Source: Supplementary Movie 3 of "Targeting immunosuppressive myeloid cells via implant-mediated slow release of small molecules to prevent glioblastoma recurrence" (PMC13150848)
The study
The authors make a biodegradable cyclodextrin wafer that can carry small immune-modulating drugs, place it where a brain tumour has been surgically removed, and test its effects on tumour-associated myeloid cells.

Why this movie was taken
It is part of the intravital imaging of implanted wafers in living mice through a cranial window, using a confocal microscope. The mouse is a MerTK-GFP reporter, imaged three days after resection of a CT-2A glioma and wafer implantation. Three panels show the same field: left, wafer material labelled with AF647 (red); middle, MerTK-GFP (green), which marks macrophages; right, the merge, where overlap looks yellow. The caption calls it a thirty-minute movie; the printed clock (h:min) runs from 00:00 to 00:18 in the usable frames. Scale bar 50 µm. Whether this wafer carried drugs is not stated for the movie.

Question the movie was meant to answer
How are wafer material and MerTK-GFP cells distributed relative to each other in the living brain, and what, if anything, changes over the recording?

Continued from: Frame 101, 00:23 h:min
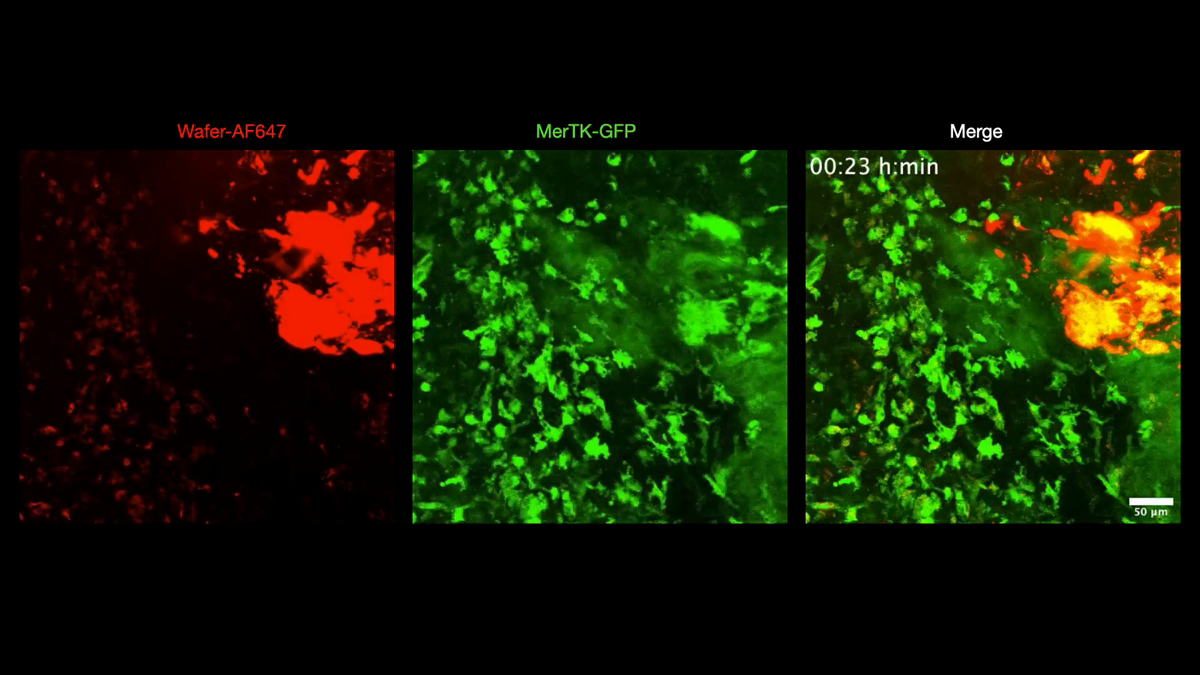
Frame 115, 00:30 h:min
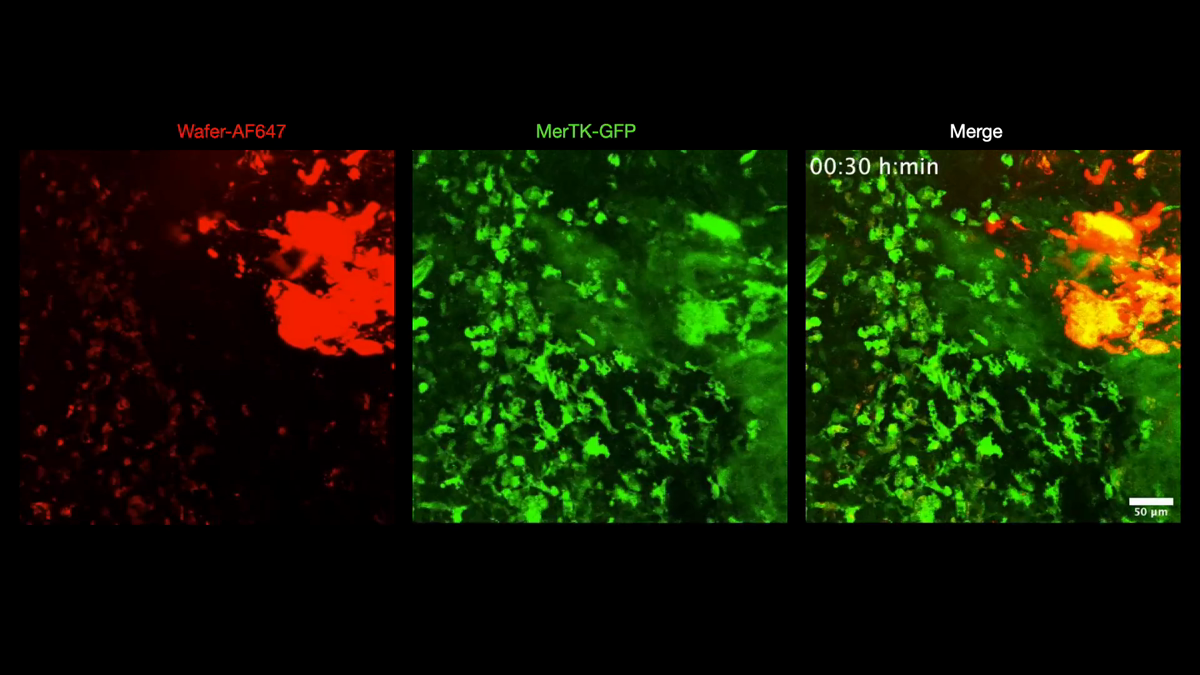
This replays minutes 23 to 30, so it adds detail but no independent evidence. The macrophages bordering the dark space keep reshaping, each at its own pace. The wedge-shaped cell facing the wafer first becomes a teardrop by minute 25, then a thin body with a knobbed tip by minute 30. Because its elongation can be followed step by step, one cell stretching now seems likelier than neighbours sliding past each other. The dense cluster strengthens its arm over the rounded gap mainly after minute 25, while small macrophages beside it open into ring-like outlines, probably ruffles or vacuoles.

Dim, branched GFP-positive bodies become clearer in the dark space from about minute 25. They could be processes reaching in, but cells entering the focal plane is likelier, since no approach is visible.

In the lower crowd, above the elongated macrophage with its dot, thin GFP-positive processes close into a lattice by minutes 28 to 30. Faint wafer-labelled specks that were already there lie inside its loops. Phagocytic cups or ruffles around debris would look like this, but the specks gain no label and the loops are not seen to seal, so engulfment is only a possibility. The deposit is unchanged.

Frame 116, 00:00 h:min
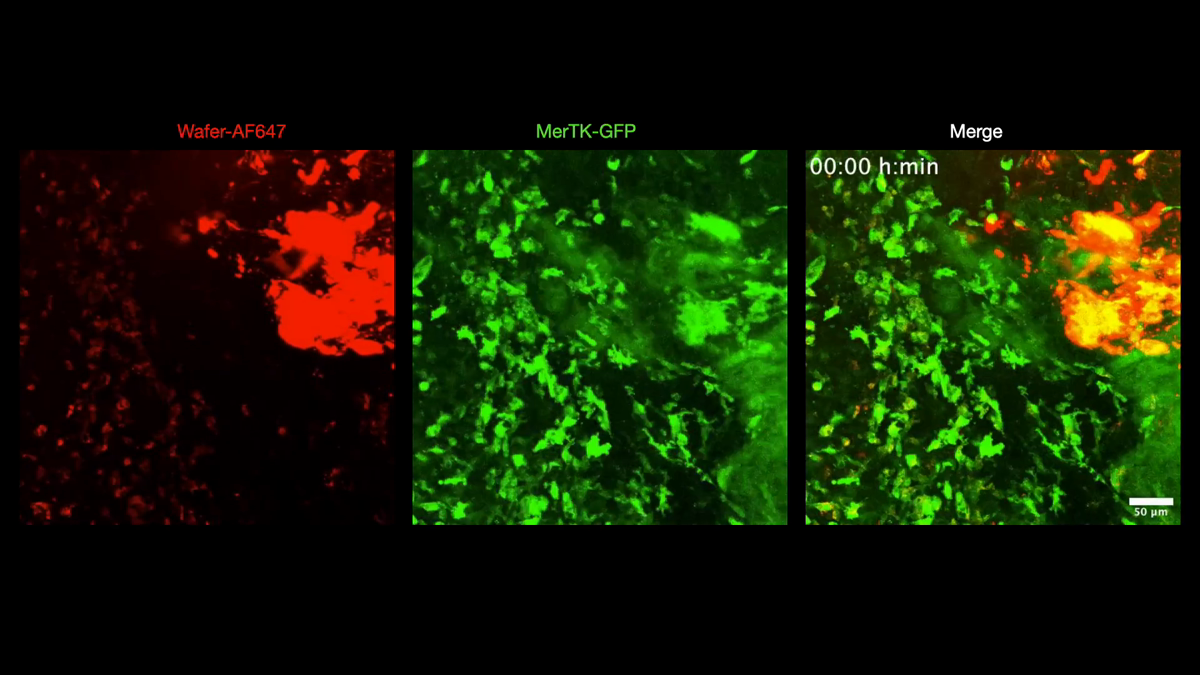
The clock has returned to 00:00 for a second time, so this is another loop of the recording and not a sudden reversal by the macrophages. The comparison adds two details. The elongated macrophage beside the small dot is present at both ends in the same place, touching its dot each time. This suggests that the dot belongs to that cell or lies anchored next to it.

In contrast, the bright rod-shaped macrophage at the outer edge at the start has no counterpart at its old place at minute 30. It is the cell that crawled outward from about minute 8 and now lies against a label-bearing macrophage more than 20 µm away. Beside it, another label-bearing macrophage has moved inward with its label. A few individual cells therefore relocate in different directions while the population keeps its layout, which argues against a shared pull toward the wafer.

The wafer deposit and most scattered label match at both ends, so the loop adds no clear evidence of uptake or release. The GFP-dim, label-bearing body in the dark space is an exception: it now lies about 25 µm farther from the deposit than at the start.

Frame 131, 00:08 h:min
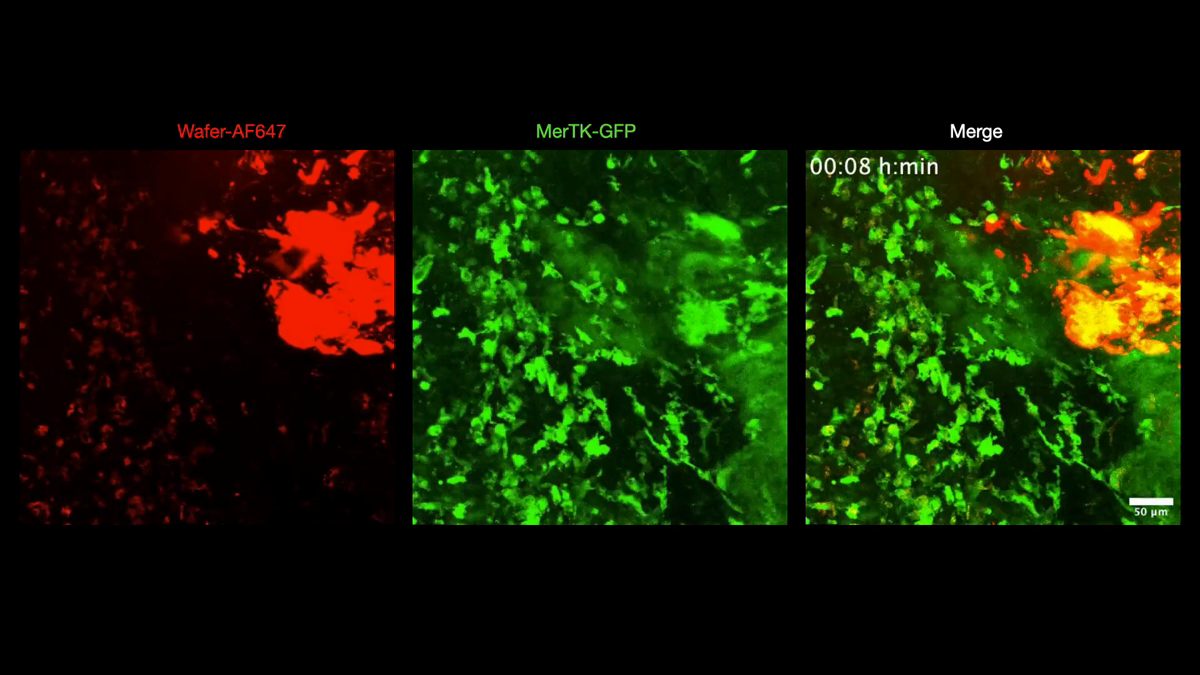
This is a third pass through the first eight minutes, so it shows the same macrophages again and is not a fresh test. Along the edge of the hazy tissue, separate star-shaped and short macrophages become a more continuous, ragged row, mostly after minute 5. Since this row breaks up again by minute 15, the cells probably extend processes that touch only briefly. The haze there keeps nearly the same brightness, so a focus shift is not needed to explain the row.

In the lower crowd, a blunt diagonal macrophage sends up an irregular arm by about minute 6, perhaps an early stage of the later hole-bearing column.

A round, bright macrophage at the outer side keeps its shape and nearly its place throughout, and it is clearly label-bearing. It therefore fits the wider pattern, in which macrophages rich in label change less than those with little. This could mean that loaded phagocytes settle, or that settled cells had more time to collect material. The deposit and scattered label again show no clear transfer.

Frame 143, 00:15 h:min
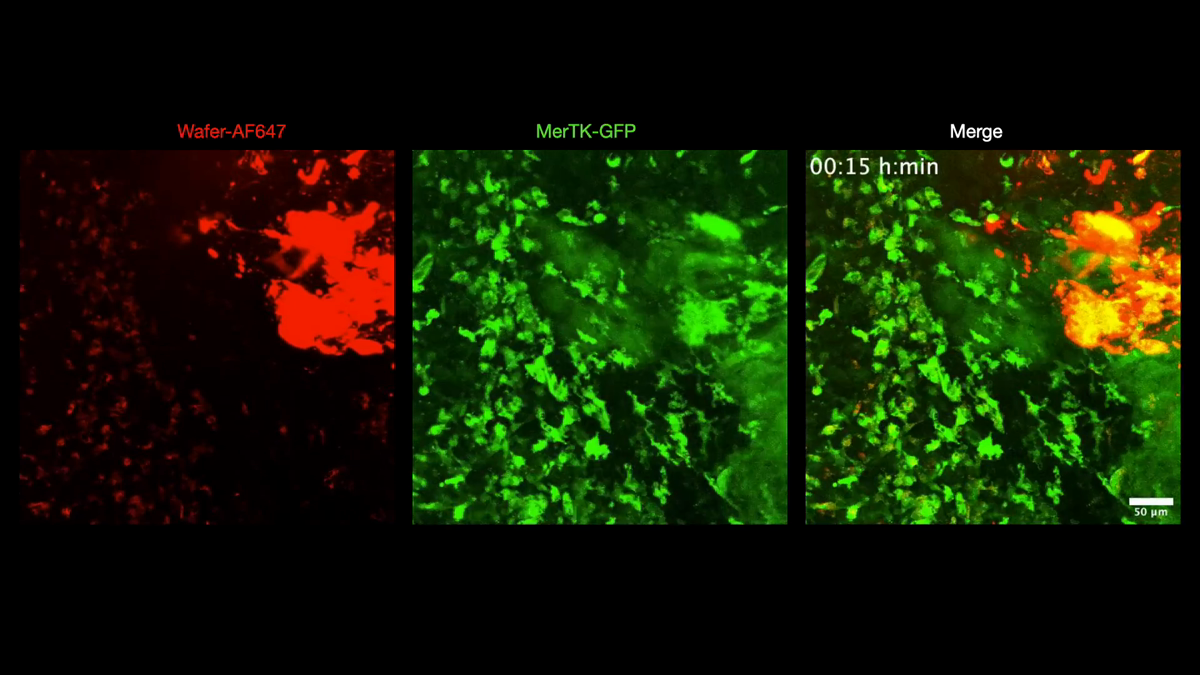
This is a third pass through minutes 8 to 15, so the macrophages' behaviour is not being tested afresh, but the cells show two more details. In the lower crowd, the macrophage that later forms the ring-tipped process already has a small dark hole at minute 8, as it did at the start of the recording, and several are clear by about minute 13. Because holes are present before the ring, they need not all come from it folding closed. Pre-existing vacuoles now seem somewhat likelier, although gaps between overlapping lobes would look similar.

Within the hazy tissue, a macrophage with spread arms gathers into a thicker body by about minute 11, while its star-shaped neighbour reaches toward it. A dim, speckled GFP-positive patch then becomes more obvious beside the gathered cell. It could be a thin ruffle or another cell at a slightly different depth.

The deposit keeps its outline, and I see no wafer label passing into these particular cells. The only label that visibly comes to a macrophage in these minutes is the small GFP-poor fragment in the lower crowd.

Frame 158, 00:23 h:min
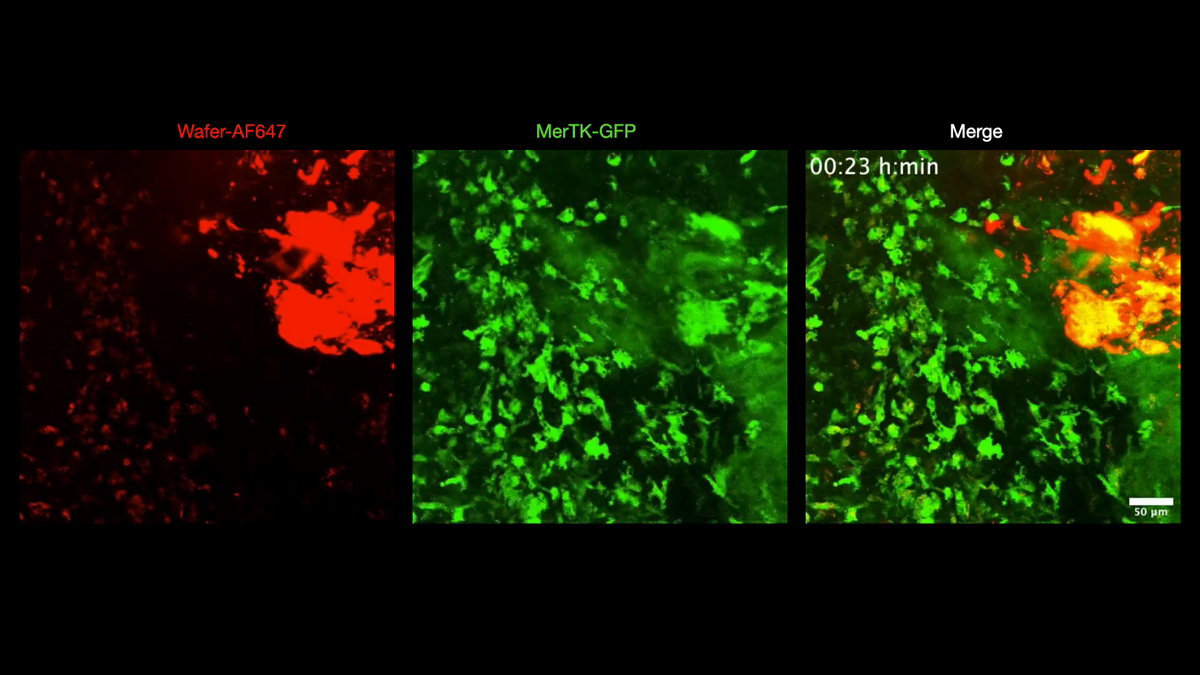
The macrophages repeat their local reshaping here, because this is a third pass through minutes 15 to 23 and not a new test. The order of events in the hole-bearing macrophage can be read more closely. Its short process becomes a thin, beaded thread with a ring-shaped tip by minute 16. The thread then thickens slightly while its tip stays within about 4 µm of the same place to minute 23. This looks like one extension that is kept and strengthened rather than repeated extension and retraction, and no cup is seen to close around a target.

The elongated macrophage beside the small dot is bright throughout and rests against the dot. The short rod-shaped macrophage in the hazy tissue also keeps its place while its neighbours change their edges. In the lower crowd, the small wafer-rich fragment that reached a lobed macrophage stays lodged as the macrophage separates into two lobes on either side of it. It is therefore held at or between cells but is not clearly inside one. The wafer deposit is unchanged, and no label visibly enters the ring-tipped process.

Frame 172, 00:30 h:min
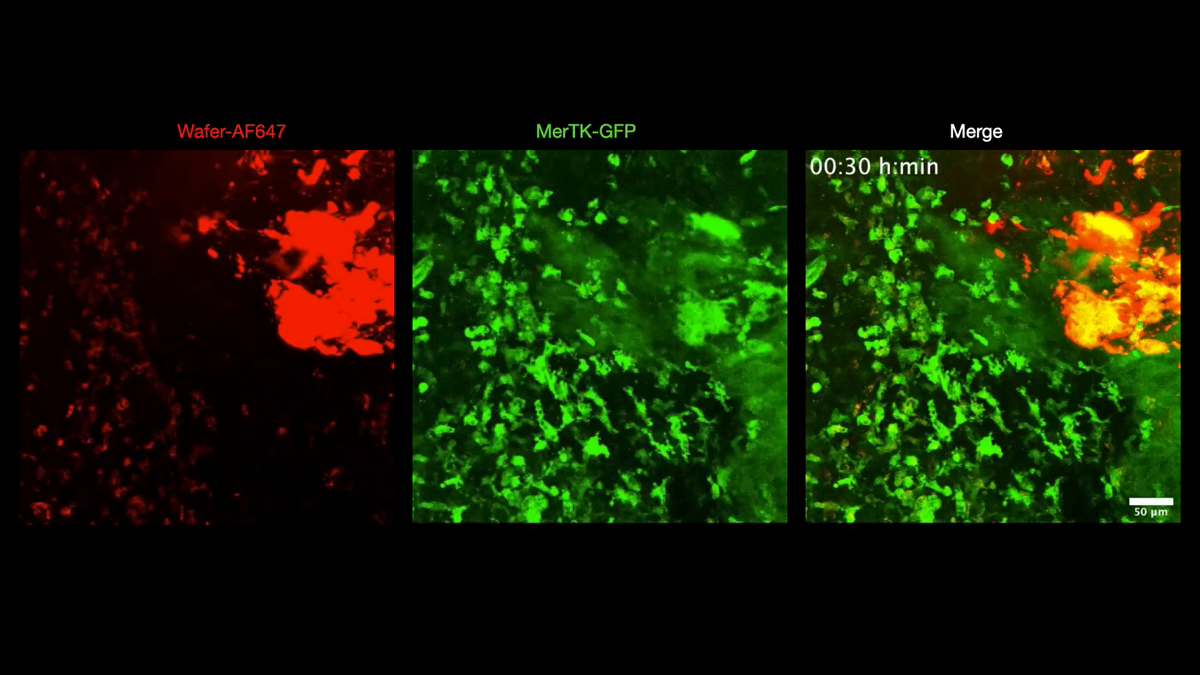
This third pass through minutes 23 to 30 is not a new test of the macrophages' behaviour, but it shows how their contacts loosen. The open network facing the wafer comes apart in stages: the wedge-shaped cell narrows above it, while below it a thin strand and a branched group become distinct by about minute 28. The network was therefore probably several touching macrophages, each redistributing its actin cortex, although overlap in depth could hide remaining links. In the lower crowd, the arched process straightens and widens into the hole-bearing column mostly by minute 26, then changes little.

A round, label-bearing macrophage beside that column keeps its place and its label, and nothing visibly passes between the two. The crisp label in the last image of the separate wafer panel belongs to minute 0, because that panel loops one image before the others, so it shows no uptake. In the merged view, which does not loop early, scattered label stays where it was and is slightly dimmer. The deposit is unchanged.

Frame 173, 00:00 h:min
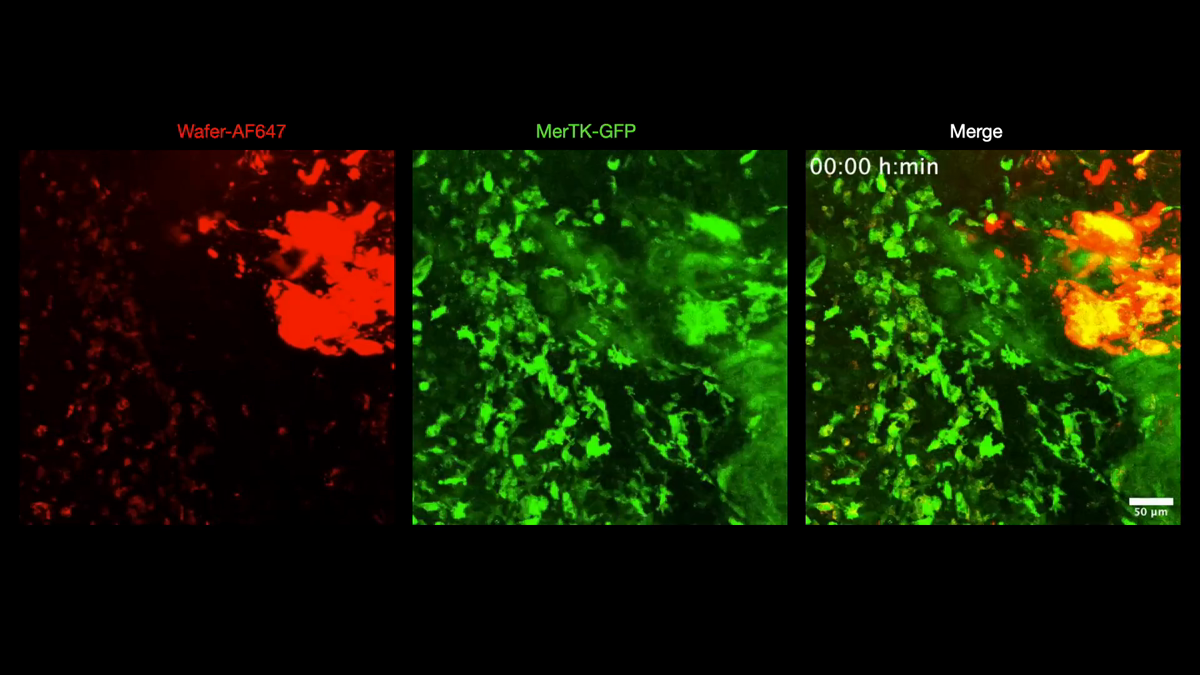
The clock has looped for a third time, so the macrophages have not reversed; this is the start and end of the same thirty minutes again. The net change in the lower crowd was local: an open, cell-poor gap at the start is partly occupied at the end by the hole-bearing column, because a cell already bordering it extended inward. The large compact macrophage, the granular patch and the elongated cell with its dot still anchor the layout. A faint, round GFP-positive haze in the tissue toward the wafer is clearest at the start. The other haze fades much less, so a local structure leaving the focal plane is likelier than a shift of the whole field.

The separate wafer panel looks almost identical at 00:30 and 00:00 because it restarts one image early, so it cannot be used to compare the ends. The merge is safer evidence. There, most label-bearing cells and fragments persist. The exceptions are a small fragment now wedged between lobes of a macrophage and a few label-bearing cells that have shifted by about a cell length. This still favours uptake mainly before imaging, with some handling of material during it.

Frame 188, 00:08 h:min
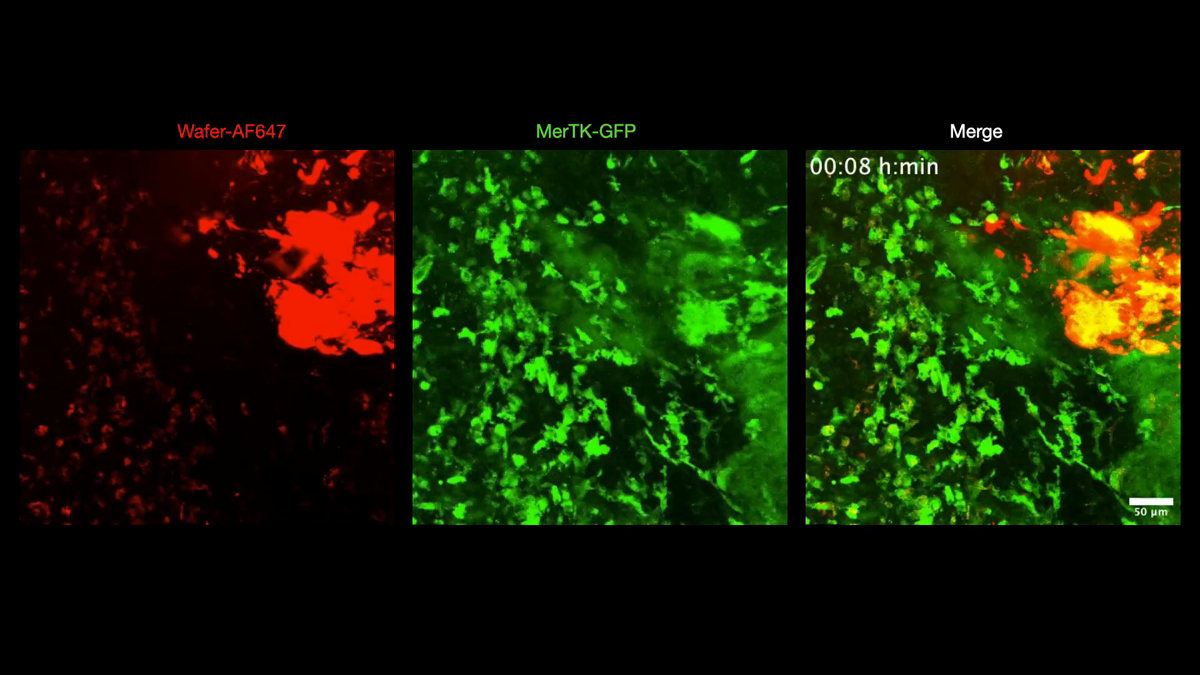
This is a fourth pass through the first eight minutes, so it adds detail but no new test. In the dark space nearest the wafer, the branched macrophages stretch into longer, thinner bodies. A beaded GFP-positive strand running from them toward the hazy tissue becomes more continuous by about minutes 5 to 6. The cells could be extending actin-rich processes along a surface such as a vessel or tissue edge, but no marker shows one. Because the strand weakens again by minute 15, transient extension or a shift in focus explains it better than lasting growth.

Closer to the crowd, a comb-shaped macrophage loses most of its side prongs by about minute 3 and becomes a slimmer, ragged diagonal body, probably by retracting them into one main axis.

Of a small pair of wafer-rich, GFP-poor fragments among these active cells, one keeps its place, while the other drifts about 3 µm toward a macrophage by minute 8. Such independent movement points to a cell moving or holding that fragment rather than to tissue drift. The deposit is unchanged, and reshaping again occurs without visible uptake.

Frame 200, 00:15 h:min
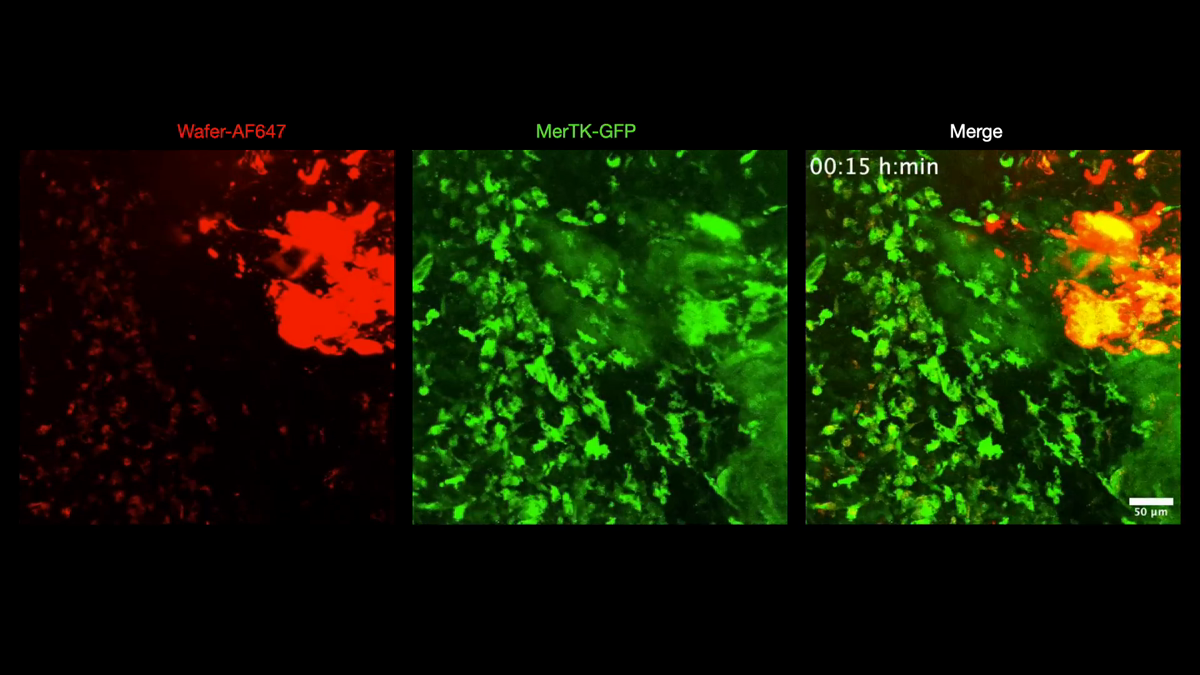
This is a fourth pass through minutes 8 to 15, so the macrophages' behaviour is not independently tested, but two cells can be followed more closely. The lobed macrophage below the repolarising outer cell loses its upright lobe by about minute 11 and draws out sideways, with a narrow process pointing at the neighbouring crowd and nearly touching it through minute 15. It has probably retracted one protrusion while extending another, which is repolarisation in place; crowding hides whether a real contact forms.

Beside the dense cluster, a V-shaped macrophage fills into a broad triangle by minute 11, then becomes dimmer and smaller by minute 15. A thin actin-driven sheet that spreads and withdraws would explain this, though partial loss of focus is possible.

The granular patch still holds its place between these active cells. The wafer deposit is unchanged, and no label visibly enters either reshaping cell.

